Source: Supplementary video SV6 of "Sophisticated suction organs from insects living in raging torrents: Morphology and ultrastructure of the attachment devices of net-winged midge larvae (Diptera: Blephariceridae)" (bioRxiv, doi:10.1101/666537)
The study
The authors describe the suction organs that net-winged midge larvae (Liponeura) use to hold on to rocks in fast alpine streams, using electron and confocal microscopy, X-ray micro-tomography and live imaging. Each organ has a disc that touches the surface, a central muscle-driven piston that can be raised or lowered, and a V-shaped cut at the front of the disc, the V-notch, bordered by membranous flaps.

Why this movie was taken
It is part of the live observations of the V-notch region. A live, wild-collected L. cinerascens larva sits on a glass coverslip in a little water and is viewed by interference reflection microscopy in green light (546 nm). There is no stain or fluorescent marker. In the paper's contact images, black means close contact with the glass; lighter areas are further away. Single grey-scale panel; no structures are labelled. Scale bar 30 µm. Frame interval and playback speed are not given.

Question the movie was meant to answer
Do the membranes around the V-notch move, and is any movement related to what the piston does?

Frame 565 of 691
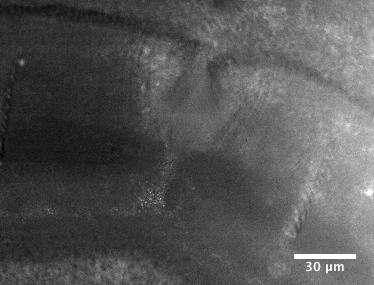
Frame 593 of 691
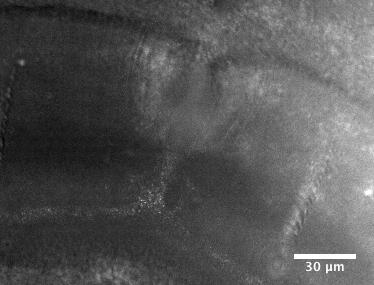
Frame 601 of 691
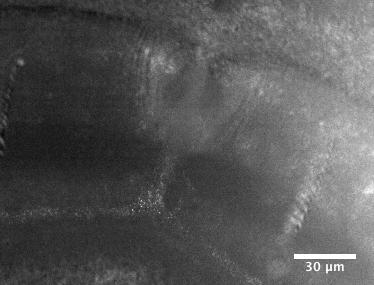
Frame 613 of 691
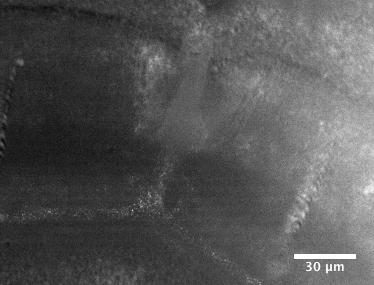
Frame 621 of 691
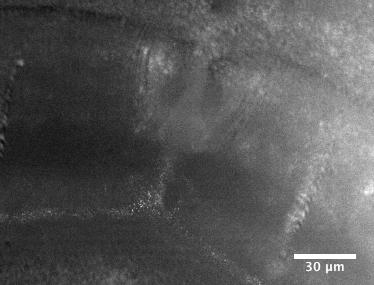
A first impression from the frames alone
The notch opens only after the tight contact has gone, then recloses without detachment. The frames show the inner grainy zone retreating and the rim lightening by about 603. The darker-side flap then parts abruptly at about 611-613, widening the cleft from about 8 to 13 µm, and mostly returns by 621 while the disc stays put. If the notch were the release valve, it should open before or during the loss of contact. Here it cannot have caused the visible release. In Hapalothrix, muscle-controlled opening often precedes detachment. This event may be a vent for residual suction, a flush of the chamber, an aborted step, or a passive kick from water pushed out by the descending piston.

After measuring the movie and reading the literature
Sucker's notch flap twitches after suction has eased
In one recorded event, about ten video frames after a net-winged midge larva's sucker eased its inner contact with the glass, one flap of its front notch snapped about 4 µm open and largely closed again without the sucker moving, which is the kind of one-sided notch twitch the source paper already describes.

What cannot be tested comes first: nothing here records muscle, flow or pressure, so the cause of the movement is inferred. The complete sequence is seen once, in one organ.

The larva's sucker draws its disc on to the glass by raising a piston. The first reader saw the inner disc lose contact, then one flap of the front notch snap open and close while the disc stayed put, and concluded that the notch could not have caused the release.

The event is real. Inner-zone brightness, a measure of contact, falls slowly from about 565-575, then sharply, to a plateau at 603. At 613 the darker-side flank jumps about 7 px (3.3 µm), while the other flank and a disc joint move at most 0.3 px. It is by far the largest excursion of that flank in the movie. The gap goes from about 7.8 to 12.1 µm and is mostly back by 621. But the same flap eases outward from about 545, and the rim tips rearrange at 599-603 with the contact loss. Only the wide opening is late.

SV6 is a crop of the last 691 frames of SV4, which shows the piston region. The central opening brightens in a step with the contact loss and only creeps at 613. That favours a short pull on one flank over a push of water from the piston, but sampling every fifth frame leaves room for a brief kick.

A search of SV4 found four transient wide openings, all after most contact had gone; one is this event, and two of the contact losses led to sliding of the disc. At 186 and 1556 no opening was caught, which is weak evidence: one lasting one to three frames would be caught 20-60% of the time. At 811 the gap widened and stayed wide during refocusing. Against a simple piston-first account, contact fell before 436 and 2026 while the piston proxy was flat or slightly down.

Inner-contact loss is not rim detachment, and the disc does not detach at 613. The order therefore does not count against a release valve. In SV5 a far larger opening precedes detachment.

The paper already describes twitches without detachment, including one flank pulled "just a few micrometres before relaxing", and argues they are active. Its live-contact figures 3, 4 and 6 do not show this order. Hapalothrix and Blepharicera reports concern opening or inflow before detachment. What is left as new is one timing detail. The next step is to score every twitch against the piston in full-rate SV4.

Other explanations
1) Passive opening by water pushed out by the piston (about 25%). For: the authors read flap flicker with a relaxed piston as flow; at 811 the gap widens with the piston step. Against: at 613 the proxy only creeps and one flank moves. Flow untested.
2) Vent or flush (about 10% as a function; could be the purpose of an active pull). Against: inner brightness changes little at 613. Untested without tracer or pressure.
3) Body tug or disc shift (<5%). Against: disc joint -0.3 px, opposite flank 0.0 to +0.3 px. The noisy hatch track reads -1.0 px.
4) Artefact (<2%). Against: local, graded recovery, seen in both encodings, though of one recording.
5) The notch opened first and caused the loss: excluded for the wide opening at 613; not excluded for a small leak.

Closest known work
Nearest: source preprint 10.1101/666537 (opened, passages): same kind of event, a one-sided few-µm twitch without detachment. Left as new: only its timing, after inner contact loss, in one event. PMC8565926 (opened, passages): Hapalothrix; V-notch opening "often preceded" detachment and movement; about full detachment. PMC7286893 (opened, passages): Blepharicera; ink enters through the nick when the sucker is about to detach; no twitch timing. PMC8942358 (abstract only): artificial microcup, seal breaking.

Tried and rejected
Regional brightness missed the opening. Gap width in row 68 failed at 613. High-pass alignment of SV6 to SV4 gave a broad peak; the open-cleft frame and file ends fixed the offset. First scale-bar reading used a wrong crop, redone. SV4 texture was dominated by refocusing at 600-1100. My first draft counted 811 as a contact loss with no wide opening and the piston as a sufficient cause; both are withdrawn. Fractions of contact lost at 436 exceed 1 because brightness shifts as the disc slides, so they are not used as exact values.

